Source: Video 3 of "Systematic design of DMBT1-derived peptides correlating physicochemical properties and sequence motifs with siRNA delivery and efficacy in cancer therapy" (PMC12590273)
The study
The authors design peptides from the human protein DMBT1 to carry siRNA into cells, and test siRNA binding, serum stability, uptake and gene silencing in cancer cell lines.

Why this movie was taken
It is one of six movies, one per peptide, following labelled siRNA in living A375 human melanoma cells; here the peptide is HR25. Red is Alexa Fluor 555-labelled siRNA (50 nM) complexed with HR25; green is GFP marking early endosomes, delivered with a BacMam reagent. Both are pseudocoloured and merged with bright field in a single panel. Cells were incubated with complexes for 30 min, washed and reseeded in medium with 2.5% serum, then imaged on an IncuCyte at 20×. The printed clock runs from 0 h to 21 h 52 min; the caption says one image every 30 min, but the file holds only about 24 distinct frames. Scale bar 200 µm; field 0.79 x 0.58 mm.

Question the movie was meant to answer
Where is the siRNA signal relative to the early-endosome marker, and does this change over time?

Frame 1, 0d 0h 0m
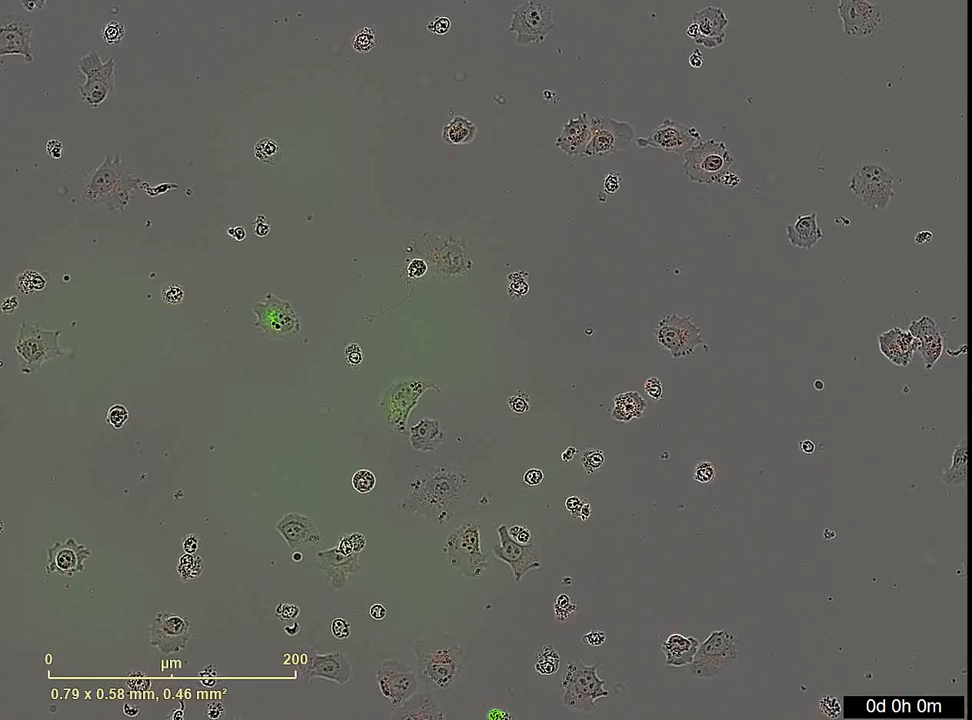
These A375 melanoma cells are handling a cargo they cannot take up efficiently unaided: siRNA, bound here to the peptide HR25. Such complexes generally stick to the cell surface and are endocytosed into early endosomes, which sort their contents to recycling or to late endosomes and lysosomes. Silencing requires some siRNA to escape into the cytosol and load into RISC. The experiment asks whether the siRNA stays with the GFP early-endosome marker or parts from it; at 20×, overlap can suggest a shared region but cannot prove escape.

The cells are still recovering from reseeding. Some have spread, with ragged, spiky margins, while many remain small, round and granular; these may be unattached, stressed or dying, which one frame cannot distinguish. Uptake has probably begun during the 30 min incubation, because faint, patchy siRNA signal already lies over a subset of cells, often near the nucleus, though surface-bound complexes could contribute. GFP is obvious in only about three cells, strongest beside the nucleus and around dark vacuole-like bodies in one spread cell. BacMam expression is therefore sparse, and the broad GFP-channel haze between cells is background. Most siRNA-positive cells lack visible marker, so their cargo cannot yet be placed relative to early endosomes.

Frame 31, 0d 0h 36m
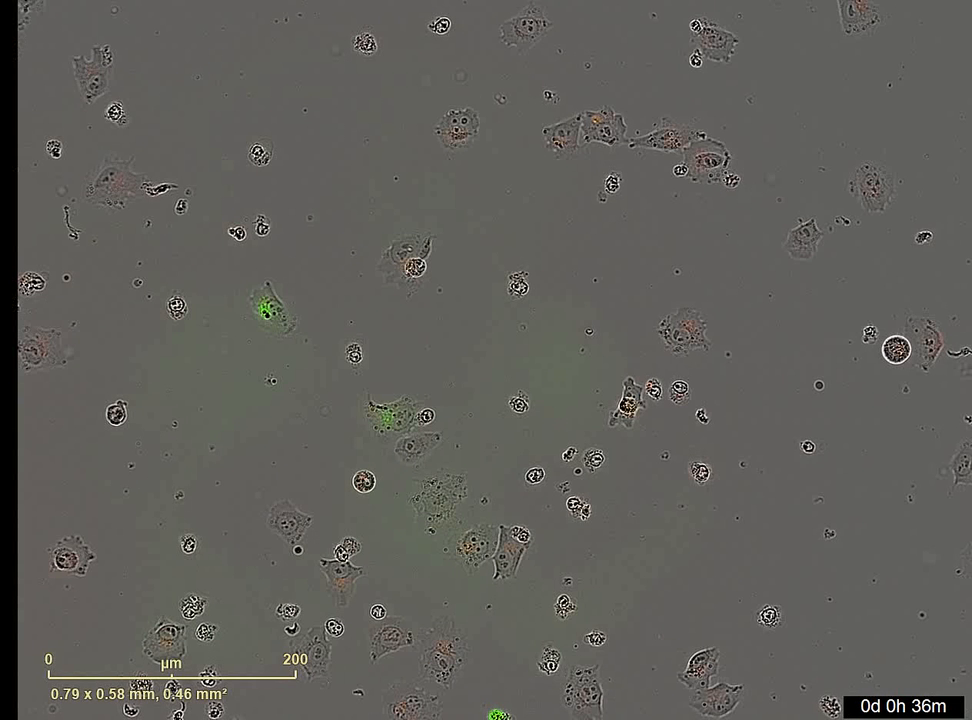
The melanoma cells are concentrating siRNA even though free complexes have been washed away. Across the field the area with clear siRNA signal has grown by about three-quarters, and patches near the nucleus are more distinct, while several immobile granular bodies keep the same weak signal. Cargo already bound or internalised is therefore probably being gathered inward in vesicles; late entry of surface complexes and a focus change after the first frame could add to the gain.

The spread cells are actively crawling and remodelling their edges. The two clearest GFP-positive cells have changed shape: one has elongated with its marker still beside the nucleus and dark vacuole-like bodies, and the other now holds its marker toward one side. This fits endosomes being kept near the cell centre, probably by dynein on microtubules. Neither shows a convincing siRNA patch, and most patches elsewhere carry no marker, so the relation to early endosomes remains open.

One siRNA-positive cell of a touching pair has rounded up, which could be mitotic entry or detachment. Most small, granular bodies have not spread, and a few have shifted, which makes loosely attached or dying cells more likely.

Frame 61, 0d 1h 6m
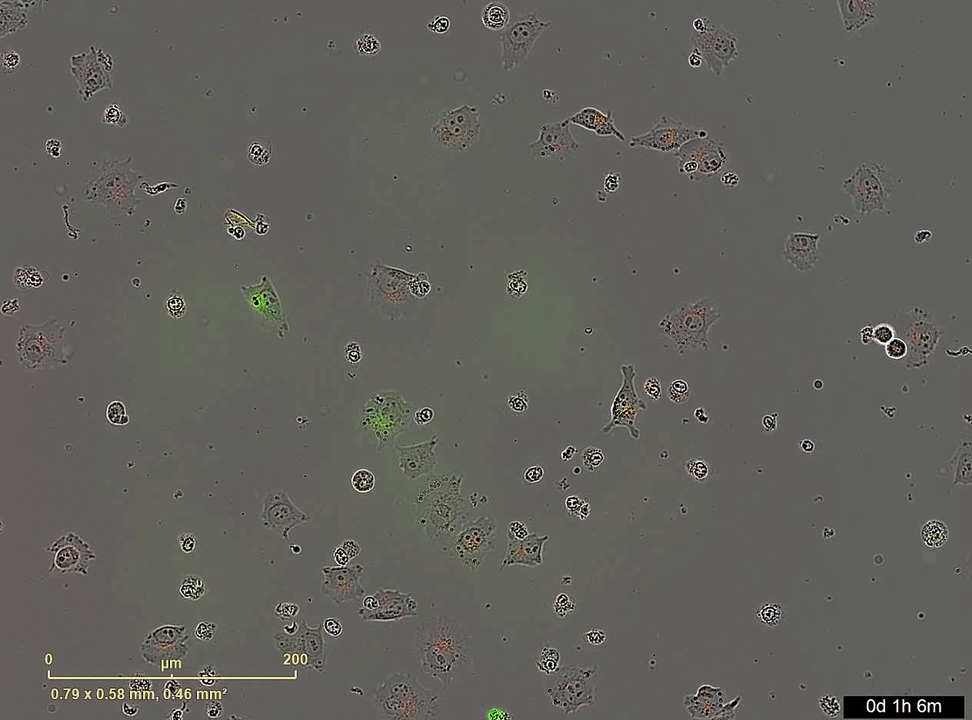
The rounded siRNA-positive cell has divided: two smaller, smooth round cells now touch where it stood, so its rounding was mitotic entry rather than detachment. Mother to paired daughters took no more than one 30 min interval, typical of anaphase and cytokinesis, and shows that cargo loading did not block division in this cell. Division should share its endosomes between the daughters, diluting siRNA per cell, but their signal is too weak to judge the split.

Elsewhere the spread cells keep migrating. One siRNA-rich cell has narrowed into a spindle and pulled away from its neighbour, another has stretched into a bipolar form, and both keep their cargo near the cell body. The larger GFP cell has spread more evenly, with its early-endosome marker around the vacuole-like bodies, still without a convincing siRNA patch. The new sliver bright in both channels is probably autofluorescent debris, not colocalisation. Most siRNA therefore remains in cells lacking a clear marker.

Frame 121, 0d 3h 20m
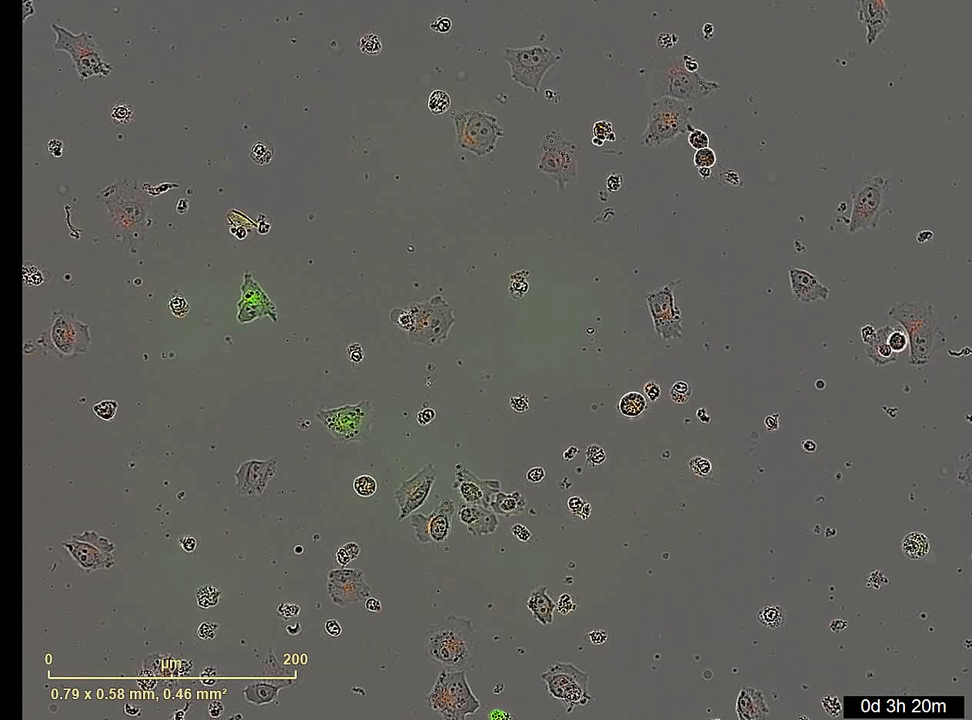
Endocytosed siRNA is gathering near the cell centre: several spread cells now hold a compact patch beside the nucleus where they had scattered specks. This fits delivery to late endosomes or lysosomes, though those compartments are unlabelled, and no diffuse cytosolic signal is evident. Weak marker-channel signal now accompanies about a quarter of the siRNA area, against less than a fifth at 1 h. The larger GFP cell has crawled about 30 µm and contracted, crowding early-endosome marker around its vacuole-like bodies. A few specks there hint at siRNA overlap, but strong GFP makes that tentative.

Loaded cells have met different fates. One cell of a touching siRNA-positive pair has been replaced by two adjoining round cells, probably a division, with siRNA visible in at least one. Near the field centre a broad, flat cell gave way to two round bodies by 2 h and two small spread cells now, probably another division, though granular fragments obscure it. Of the earlier daughters, one appears to be flattening while the other stays round. The bipolar cell has rounded, perhaps for mitosis. The siRNA-rich spindle instead broke into bleb-like lobes and shrank into a granular body, probably dying, so its earlier narrowing was likely retraction rather than migration; one cell cannot implicate the cargo.

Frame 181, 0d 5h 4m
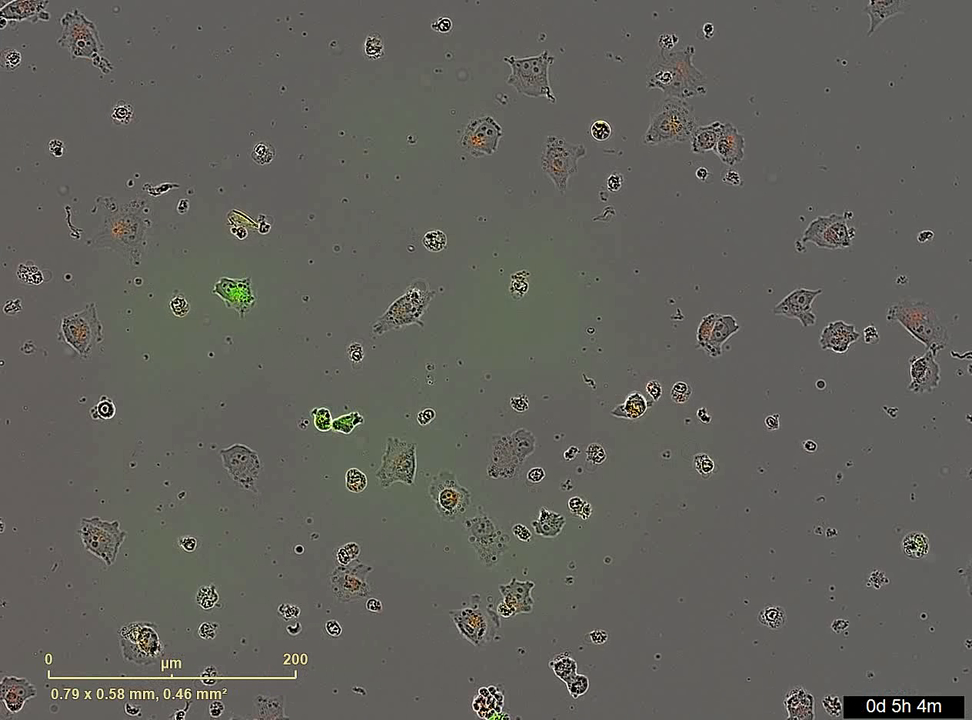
Early-endosome-marker signal is building up where the siRNA sits, in cells that had no obvious marker. The share of siRNA area that carries it has risen from about a quarter to nearly half, while places 30-40 µm away show almost none, so general haze does not explain it. Rising BacMam expression that labels siRNA-containing endosomes would do this; growing autofluorescence of lysosomes would too. The siRNA itself stays in compact patches beside the nucleus, which argues for continued vesicular retention.

The GFP-positive cell with the vacuole-like bodies has probably divided. It drew into a compact shape by about 4 h, and two touching bodies, one round and one ragged, now stand in its place. Both hold marker, as expected if early endosomes were shared at cytokinesis. The ragged outline leaves fragmentation of a dying cell possible, and neither body shows clear siRNA. The other GFP cell has gathered its marker into a central cluster.

Cells that divided earlier are returning to interphase form: both recent pairs have flattened, and siRNA is visible in at least one daughter of each. Near the lower edge, another spread cell has been replaced by two touching round cells, probably a further division. The rounded bipolar cell has put out short processes again without dividing or flattening, so mitosis now looks unlikely.

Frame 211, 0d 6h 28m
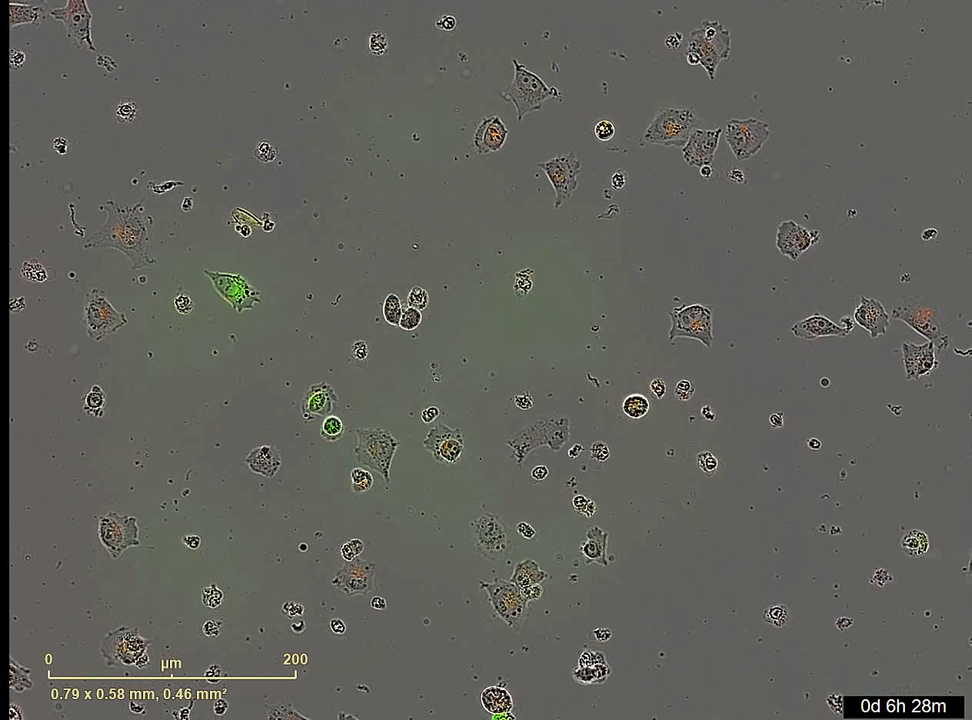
The GFP-positive pair now looks like daughters of a division rather than a dying cell breaking up: one has spread a thin lamella around a central pool of early-endosome marker, while the other remains smooth and round. Neither holds clear siRNA. The other GFP cell has elongated, keeping its marker clustered beside the nucleus; a siRNA-like speck at its margin is too faint to call overlap.

The loaded cell that was bipolar at 1 h and round at 3 h has drawn in its short processes and is again a smooth, refractile sphere with its cargo retained. Rounding twice without dividing makes poor attachment or stress more likely than normal mitosis. One elongated cell near the field centre has given way to three touching round bodies. This could be a tripolar division, which aneuploid tumour cells can undergo, or two daughters beside another cell; the interval hides the intermediate steps.

Other spread cells have crawled tens of micrometres while keeping siRNA patches near the nucleus. Nearly half of the siRNA area still carries marker-channel signal, unchanged since 5 h, so prolonged vesicular retention still fits best, without visible cytosolic release.

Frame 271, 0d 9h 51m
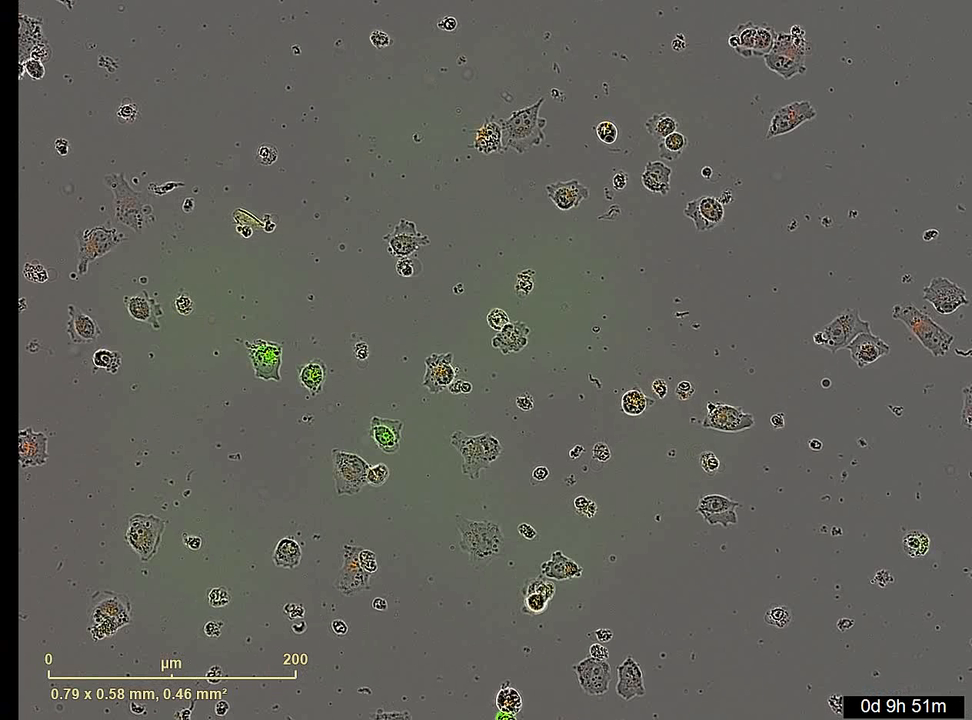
Division is now spreading the retained siRNA through the lineage. One siRNA-positive cell rounded into a smooth sphere by about 8 h, and two spread, siRNA-positive cells now flank its place, probably its daughters. A second loaded cell was also probably replaced by two separating cells, and near the top a third, with a strong perinuclear patch, is now two touching round cells that both carry siRNA. Halving the endosomal cargo at cytokinesis would lower each cell's dose. In that third lineage the siRNA patch also carries marker-channel signal, and across the field well over half of the siRNA area now does.

The GFP-positive daughters have both flattened and crawled nearly 80 µm apart, each with early-endosome marker around its dark vacuoles and no convincing siRNA. The other GFP cell shows a few siRNA-like specks beside its marker cluster, tentative because bright GFP can mimic them.

Other loaded cells are failing. The sphere that rounded twice stayed round beyond 8 h and is now granular without having divided, suggesting mitotic arrest or death. Another siRNA-positive cell rounded and now looks lumpy, with cargo concentrated, probably dying. The three-body group has yielded two separated spread cells with small granular companions, making my tripolar-division suggestion less likely.

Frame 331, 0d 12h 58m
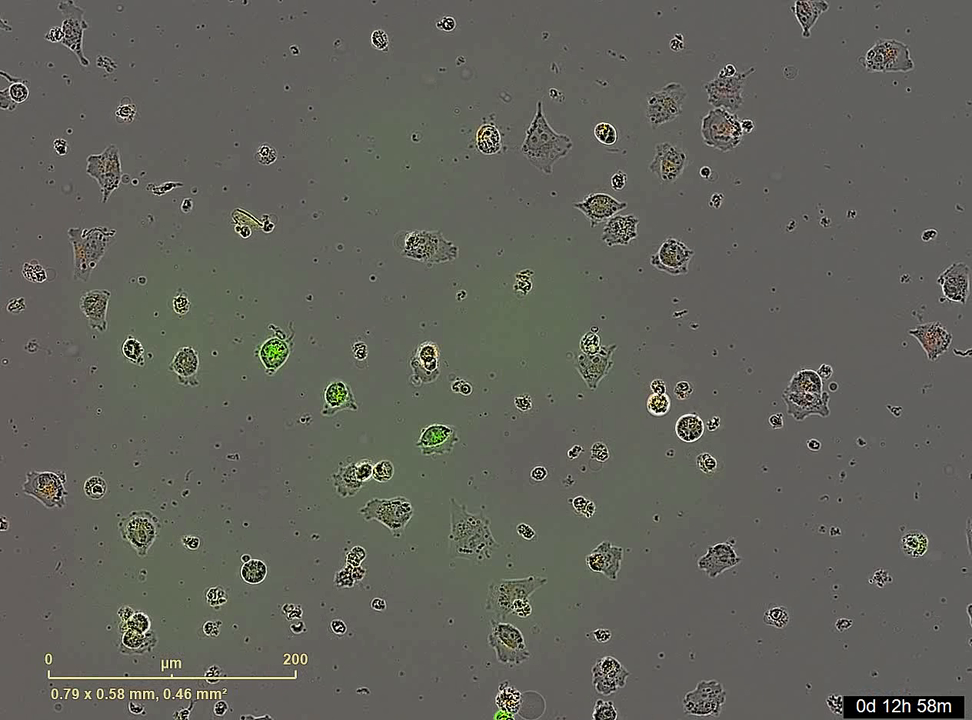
The melanoma cells are still dividing after hours of carrying siRNA, and one division is now caught in the act. A spread, siRNA-positive cell drew into a dumbbell at about 10 h 50 min, its middle pinched as by an actomyosin ring in cytokinesis; two overlapping bodies remain, one round with visible cargo and one flattening. The siRNA-positive daughters near the top have spread and moved apart, each keeping cargo near its nucleus.

Other loaded cells have diverged. One spread cell withdrew its edges over about two hours and became a smooth sphere, either mitotic or detaching. The long-rounded, undivided sphere blebbed by about 10 h 50 min and has condensed into a small refractile body, as in apoptosis. The lumpy cell near the top stays granular, and a previously siRNA-rich cell has collapsed into fragments, both supporting death.

The surviving cells' siRNA patches are somewhat weaker, which dilution, degradation, bleaching or focus could explain. Their marker-channel signal has grown instead and now accompanies about two-thirds of the siRNA area, so weakening need not mean escape from labelled vesicles. The GFP daughters lack convincing siRNA; the other GFP cell has a few siRNA-like specks at one side of its marker.

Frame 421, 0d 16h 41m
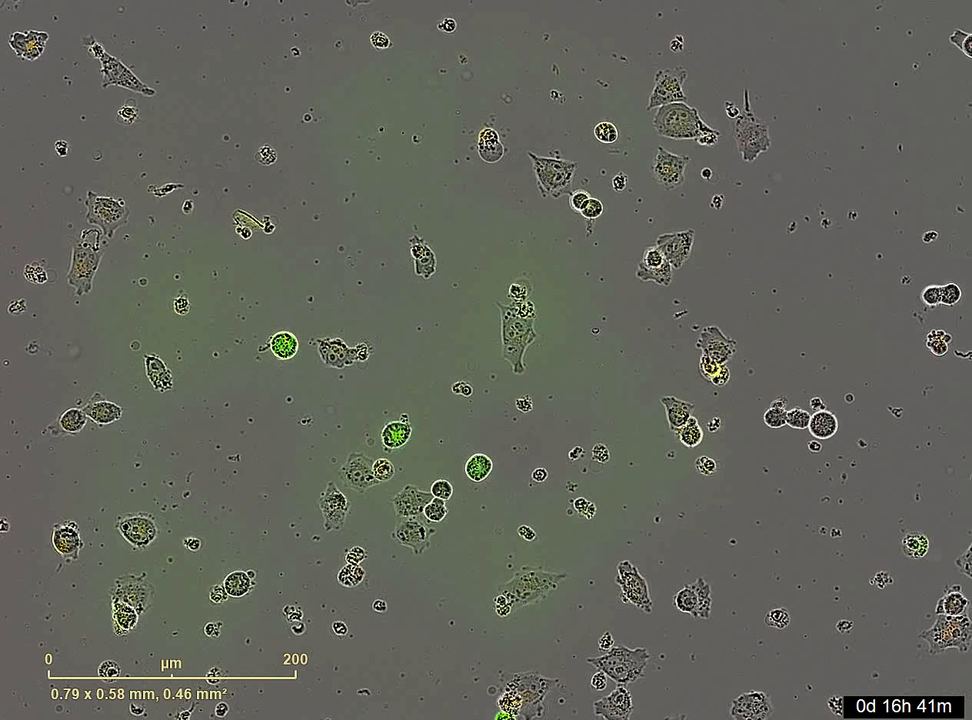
The melanoma cells are in a burst of division. The smooth sphere beside the bright granular bodies had become two touching cells by 14 h 25 min, so its rounding was mitotic rather than detachment. A spindle-shaped cell with perinuclear siRNA rounded up, left a trailing retraction fibre, and then split in under an hour. At least three other cells also gave paired daughters, including one at the right edge that passed through a dumbbell stage. HR25-siRNA loading therefore has not stopped proliferation, and each division probably dilutes the cargo further.

siRNA and early-endosome-marker signal now largely coincide: nearly nine-tenths of the siRNA area carries both, against two-thirds at 13 h. Rising marker in compartments that already held siRNA is the likeliest reason, since the patches stay punctate and perinuclear, but autofluorescence could contribute.

All three GFP cells, still spread at 14 h 25 min, have now rounded, with early-endosome marker distributed more widely through the cell body. Mitotic entry is likely, though none has divided and stress rounding would look similar. One of them, marker-rich since the start, holds a few siRNA-like specks among its marker; the sisters show none convincingly.

Loss continues too: a spread siRNA-positive cell near the right edge shrank into a lumpy granular body with its cargo concentrated, probably dying. Cytosolic release remains undemonstrated.

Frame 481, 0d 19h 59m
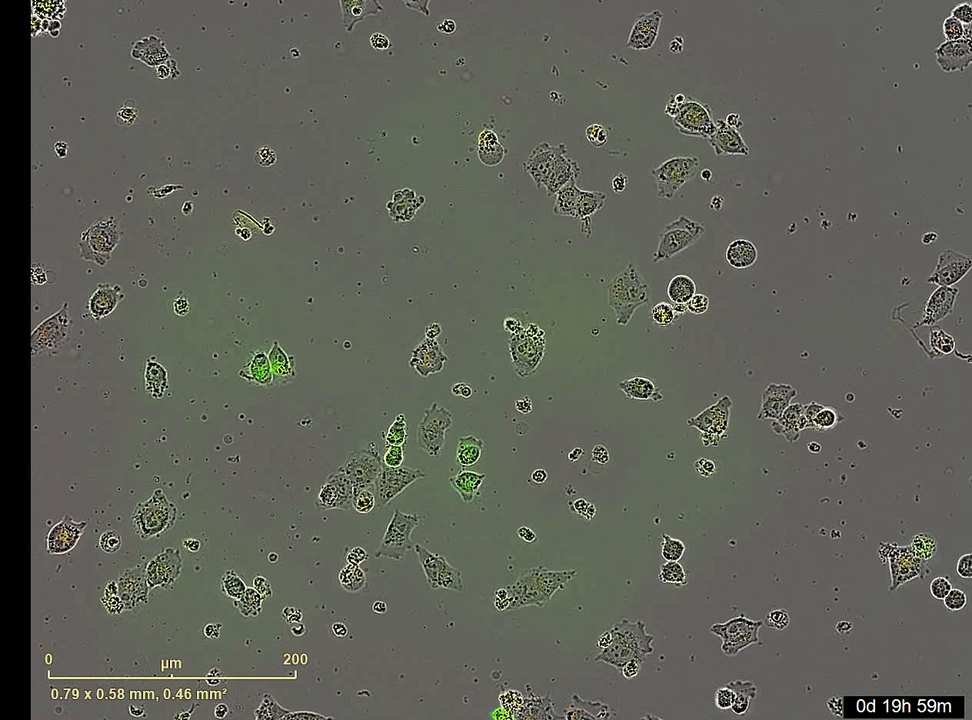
The rounding of the GFP-positive cells was mitotic in at least two of three: each had become two touching daughters by 19 h, now flattening with early-endosome marker in both. Marker in one pair gathers beside their shared border, perhaps as endosomes recluster after cytokinesis. The third cell was still spherical at 19 h, and adjoining small bodies, both carrying marker, now replace it. This suggests late division after slow mitosis, but their lumpy outline leaves fragmentation possible. siRNA-like specks lie among the marker in one daughter of the first pair and are scarce in its sister, perhaps an unequal split of cargo, though bright GFP makes this tentative.

Division continues elsewhere: a sphere near the right edge split within the last hour, while earlier pairs have spread and separated. Several cells without bright GFP, notably at the lower left, still hold perinuclear siRNA patches nearly 20 h on, and these patches now carry clear marker-channel signal, as does over nine-tenths of the siRNA area. That favours prolonged vesicular retention over wholesale release. An siRNA-positive cell has crawled against a GFP-bearing granular body, but that is contact between neighbours, not endosomal colocalisation.

